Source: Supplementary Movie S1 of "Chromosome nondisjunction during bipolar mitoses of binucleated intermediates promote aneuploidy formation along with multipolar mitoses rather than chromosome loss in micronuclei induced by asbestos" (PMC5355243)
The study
The authors film cultured human bronchial epithelial (HBEC) and mesothelial (MeT5A) cells, with or without chrysotile asbestos, for two to three days, follow individual divisions, and then count chromosomes 8 and 12 in the daughter cells by FISH. They ask how asbestos exposure relates to abnormal chromosome number.

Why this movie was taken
It is one of a set of example HBEC divisions used to classify how divisions end. Grey is differential interference contrast (DIC), showing cell outlines; green is H2B-GFP, a histone label marking chromatin. Single panel, 20x objective. The methods give one image every 10 min for HBEC cells; no clock or scale bar is visible in the frames supplied. Chrysotile, where used, was added at 2 µg/cm2 just before filming and not washed out; whether this cell was treated is not stated.

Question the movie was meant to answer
How does the cell go through mitosis and cytokinesis, and how many daughter cells and nuclei are there at the end?

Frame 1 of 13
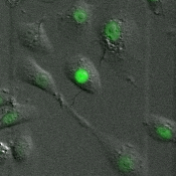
The central bronchial epithelial cell is still in interphase or just about to enter mitosis: it lies spread on the substrate, and its H2B-GFP chromatin fills one round, smooth-edged nucleus with no separate chromosomes visible. That nucleus carries roughly two to ten times more total H2B-GFP signal than its measured neighbours, so compaction or rounding alone is unlikely to explain its brightness. Stronger reporter expression is the likelier main cause, and replicated DNA could add up to a doubling. A darker patch within it may be a nucleolus, which would favour a stage before nuclear envelope breakdown.

In a normal division, such a cell condenses its duplicated chromosomes, rounds up, aligns them on a bipolar spindle and separates the sisters. An actomyosin ring then furrows the cortex between the two chromatin masses, leaving a thin midbody bridge that ESCRT proteins cut. If furrowing or the final cut fails, both chromosome sets can end up in one binucleate, tetraploid cell. The movie tests which outcome occurs here; long asbestos fibres are one suspected obstacle to cytokinesis.

Two neighbouring cells, each with a dim nucleus, are joined by a long, thin cytoplasmic strand, possibly sisters from an unfinished division. The fine thread beside the central cell could be a retraction fibre or a mineral fibre; treatment is not stated.

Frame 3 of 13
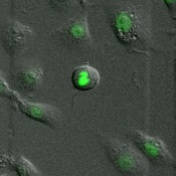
The bronchial epithelial cell has entered mitosis and is now most likely in prometaphase. Its H2B-GFP chromatin first became coarser within a still-round nucleus while the cell began to pull in its margins. The chromatin is now a bright, notched, two-lobed mass without a nuclear outline, so the nuclear envelope has probably broken down and microtubules are capturing chromosomes. The lobes are still joined and uneven, and there is no furrow, so this looks like incomplete congression rather than anaphase.

The cell has drawn into a near-sphere. In other cells, Cdk1-driven loss of focal adhesions, cortical actomyosin tension and osmotic swelling produce this rounding and make room for the spindle. Such rapid entry suggests that the initially bright nucleus was already nearing or in prophase.

The fine thread preceded rounding and still meets the cell edge, so rounding did not create it; its identity remains open. The long strand between the neighbours has parted, by abscission or simple retraction.

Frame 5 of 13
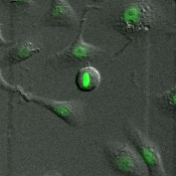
The cell has finished congression and reached metaphase: the H2B-GFP chromatin first drew into a tilted, tapered bar, then into a straight, even plate with no stray chromosomes resolvable. This supports the earlier prometaphase reading. A single bar-shaped plate points to a bipolar spindle, since a multipolar one usually gives a branched plate. Seen edge-on, the plate implies a spindle lying roughly parallel to the substrate, so the sisters should separate side by side. Kinetochore microtubules and chromokinesins probably centred the chromosomes. The plate has not split, so cohesin probably still holds the sisters until the spindle checkpoint releases APC/C.

The cell has become more nearly circular, consistent with completed rounding. The fine thread kept its far end in nearly the same place while the cell rounded, so it was probably anchored to the substrate, as retraction fibres are in other mitotic cells (PMC7614879). It is lost only as a migrating neighbour's leading edge spreads over that anchor point, so the thread may have been covered or dislodged rather than withdrawn by the mitotic cell. A mineral fibre lying on the substrate would also fit. A short projection remains on the opposite margin, perhaps another retraction fibre. Nothing visibly obstructs the spindle; cytokinesis is still untested.

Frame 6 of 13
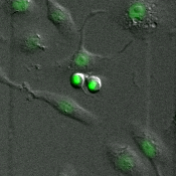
The cell has passed through anaphase and is now in telophase with its furrow deeply ingressed: the single plate has been replaced by two compact H2B-GFP masses, each inside its own small, rounded daughter. The sisters lie side by side, roughly across the former plate, as expected from a bipolar spindle parallel to the substrate. Once the checkpoint was satisfied, APC/C probably triggered separase to cut cohesin; RhoA then drove an actomyosin ring between the chromatin masses. Anaphase itself fell between frames.

The two masses match within a few percent in area and about one percent in total signal, consistent with an even partition. No chromatin bridge or lagging chromosome is resolvable, but the brightest signal is partly clipped, and gain or loss of one chromosome would be invisible here. The chromatin is still bright and dense, so decondensation has barely begun.

Furrowing has not visibly been blocked, but abscission is unproven. A small body beside the cleft may be the midbody, but the mother already carried a small projection on that same margin at metaphase, so it could equally be that projection or a retraction fibre. A thin curved membrane still spans the gap, perhaps early respreading. In other cells such bridges can last an hour or more, and furrows can regress.

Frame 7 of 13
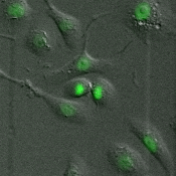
The two daughters are leaving mitosis and respreading: each has flattened from a small sphere into a low cell with a broad, thin margin, mostly on the side facing away from its sister. As Cdk1 activity falls, cortical tension probably relaxes while integrin adhesions and Rac/Arp2/3-driven actin protrusion recover. This supports reading the earlier thin curved membrane as the start of respreading.

Each daughter keeps one H2B-GFP mass. Both masses are slightly larger and elongated, and one is now dimmer and mottled, consistent with chromatin starting to decondense inside a re-forming nuclear envelope; nuclear flattening could add to this. They are still much brighter than neighbouring interphase nuclei, so decondensation is incomplete.

The cleft between the sisters persists, with a short, steep ridge where their edges meet, so the furrow has not visibly regressed. The ridge could be apposed membranes or the midbody region. No chromatin is seen crossing it, but abscission remains unproven. Spreading in opposite directions would probably pull on any remaining bridge.

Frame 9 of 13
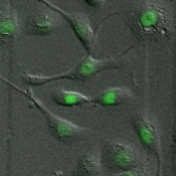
The daughters have gone from respreading to active separation and are drawing out the connection between them. The movement begins unequally: one daughter spreads and advances away while the other has drawn in its outer margin and shifts slightly toward its sister. Then both move outward, and their nuclei end about twice as far apart as before, with most of that gain coming late in the interval. Each has become a spindle-shaped cell tapering toward its sister, probably because adhesion and protrusion at the outer ends pull against a tether. The earlier ridge has given way to a narrow junction with a fine, curved strand beside it, most likely the midbody bridge or retraction fibres.

No H2B-GFP chromatin is seen in the junction, so a thick chromatin bridge is not the tether, although a very thin one could be missed. Both nuclei are dimmer and less elongated across the cell pair. Their area has grown while their total signal has hardly fallen, which fits chromatin spreading out as it decondenses.

The furrow has not regressed so far, but separation alone does not prove success. In another bronchial cell of this set, tethered sisters moved farther apart than this, then came back together as one binucleate cell. The tips here still touch, so abscission remains unproven. Whether traction helps is also open: in HeLa cells, pulling on the bridge delays abscission, and a drop in tension triggers it (PMC9730121).

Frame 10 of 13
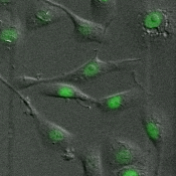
The sisters are still migrating apart, and at least one of the connections between them has given way. Their nuclei are roughly a quarter farther apart, and the cell pair has swung obliquely. One daughter has stretched into a long spindle with a tail toward its sister, probably because its advancing front outpaces release of its rear adhesions.

The fine curved strand that had spanned the gap now hangs from this daughter and ends freely in a small bead. If the strand was the intercellular bridge, the bead could be the midbody, left with one daughter after a cut on the other side; a snapped retraction fibre that recoiled would look similar. The long tail still reaches or overlaps the sister's edge, so complete abscission is not yet shown.

Each daughter keeps one H2B-GFP nucleus, now somewhat dimmer and more mottled, consistent with continued decondensation. No chromatin is resolved in the tail or strand. Two separate mononucleate daughters look increasingly likely.

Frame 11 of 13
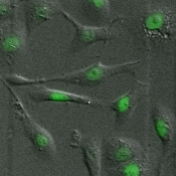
The sisters have now pulled their main cell bodies clear of each other, but a hair-thin connection probably still crosses much of the gap. The thick part of the tail that reached the sister at the last frame has drawn back, and the nuclei are about a third farther apart. Both cells contribute, moving outward by similar distances. Rear adhesions probably let go, so actomyosin could draw the thick tail in. Beyond it a faint thread continues toward the sister and fades just before her edge: a bridge arm or a retraction fibre. Final abscission is therefore not shown.

The free curved strand is gone, and a compact, refractile bead now sits where the thick tail narrows into this thread, close to where the strand ended. The strand was probably taken up against the tail. The bead fits a midbody held between two bridge arms, or a midbody remnant inherited by one daughter, although a knot of retracted membrane is possible.

The H2B-GFP nucleus of the long-tailed daughter has become narrow, almost twice as long as wide, probably squeezed within its slender cell. Its sister's is less elongated and has a shallow indentation on one side, much like the notch its chromatin had in telophase, so a re-forming nucleolus is not clearly shown. Each cell still has one nucleus and no chromatin is seen between them, strengthening the case for two mononucleate daughters.

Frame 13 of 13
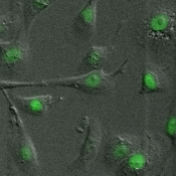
The sisters have become two separate, independently migrating cells, so this division most likely ends in completed abscission with one nucleus each. Their nuclei are now roughly three-quarters farther apart, more than four mitotic-cell diameters, with no visible connection or H2B-GFP chromatin between them. In the set's failed bipolar division, sisters stayed visibly tethered and reached only about three diameters before merging again, so these two have gone beyond that.

One daughter's tail first reached past the refractile bead and ended freely, with nothing visible between its tip and the sister. The tail then mostly withdrew, leaving a thin thread with a small bead near its end. A bead with a strand on both sides fits a midbody flanked by bridge arms and cut on the sister's side, although a knotted retraction fibre could look similar.

As the tail withdrew, that daughter shortened and its long nucleus became round. Its sister first stretched into a slender cell across the former division axis, and her nucleus lengthened with it, then became shorter as she broadened. Nuclear shape thus follows cell shape in both daughters, which supports squeezing by the slender cell. Both nuclei stay brighter than many neighbours', probably from strong reporter expression plus small early-G1 nuclei.

The cell has thus escaped binucleation as far as it was filmed, but single-chromosome missegregation would need FISH to detect, and asbestos exposure remains unknown.

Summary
This bronchial epithelial cell divides into two separate daughters with one nucleus each. Times assume that these frames are consecutive and 10 min apart; no clock confirms it.

The cell starts spread with one round nucleus (frame 1, 0 min). By frame 3 (20 min) it has rounded up and is probably in prometaphase, with its chromosomes in an uneven mass. By frame 5 (40 min) a spindle, not itself labelled, has drawn them into a single straight metaphase plate. Anaphase falls between frames. In frame 6 (50 min) two chromatin masses, matching within about one percent in total signal, lie in two deeply furrowed daughters, presumably partitioned by an actomyosin ring.

From frame 7 (60 min) the daughters respread as their chromatin begins to decondense. One moves off first (frame 8), then both crawl apart, drawing out a narrow connection by frame 9 (80 min). One strand ends freely in frame 10 (90 min). The main cell bodies part in frame 11 (100 min), with a faint thread still crossing much of the gap. The tail ends freely in frame 12 (110 min), and no connection is visible then or in frame 13 (120 min). Adhesion and protrusion probably supply the separation; whether ESCRT or mechanical rupture made the final cut is not shown.

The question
The cell passes through an apparently normal bipolar mitosis and most likely completes cytokinesis, giving two daughters with one nucleus each. For cell and nuclear number within the filmed period, the movie answers clearly. Frame 5 shows the single plate, frame 6 two chromatin masses in separate rounded daughters, and frames 7–10 show that the nuclei never rejoin. Frames 11–13 show the daughters parting, with no furrow regression or binucleation.

Separation alone would be weaker evidence: in the set's failed bipolar division, sisters stayed tethered, moved about three mitotic-cell diameters apart, then merged into one binucleate cell. Here they end more than four diameters apart without a visible tether. The follow-up is only about 70 min after furrowing, whereas chrysotile-treated RPE-1 and LC-HK2 cells regressed after 4 to 16 h (PMC4891019).

The exact moment of abscission is unresolved, probably between frames 10 and 12, and a hair-thin bridge cannot be wholly excluded. The movie does not show whether chromosomes segregated correctly: no bridge or lagging chromosome was resolved, but anaphase was missed. Asbestos exposure is unstated, so this one division cannot show its effect.

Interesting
1. One daughter keeps a bead on a trailing thread (frames 10–13). It could be an inherited midbody remnant, which can influence signalling or polarity in other cells (PMC6174351). Moderately likely; a knotted retraction fibre is the alternative. Labelling MKLP1 or CEP55 and tubulin would distinguish them.

2. The daughters head away from their former connection, and their nuclei move apart by nearly three mitotic-cell diameters between frames 10 and 13. The bridge side may become the cell rear. Traction could matter in opposite ways: tension delays abscission in HeLa cells (PMC9730121) but can rupture the bridge without ESCRT in fibroblasts whose midbody has dissolved (PMC5823655). The movement is clear, the causal link speculative. Track many pairs, confine them on micropatterns or inhibit Rac, and image CHMP4B.

3. Nuclear shape follows cell shape in both daughters. One nucleus becomes almost twice as long as wide as its cell stretches (frame 11) and rounds when the tail withdraws (frame 13); the sister's lengthens when she becomes slender (frame 12). A soft early-G1 nucleus, perhaps with an incompletely rebuilt lamina, may deform easily. The shape changes are fairly certain, though rotation could contribute; the mechanism is a guess. Three-dimensional imaging with labelled lamin, and comparison with older G1 cells at matched elongation, would test it.

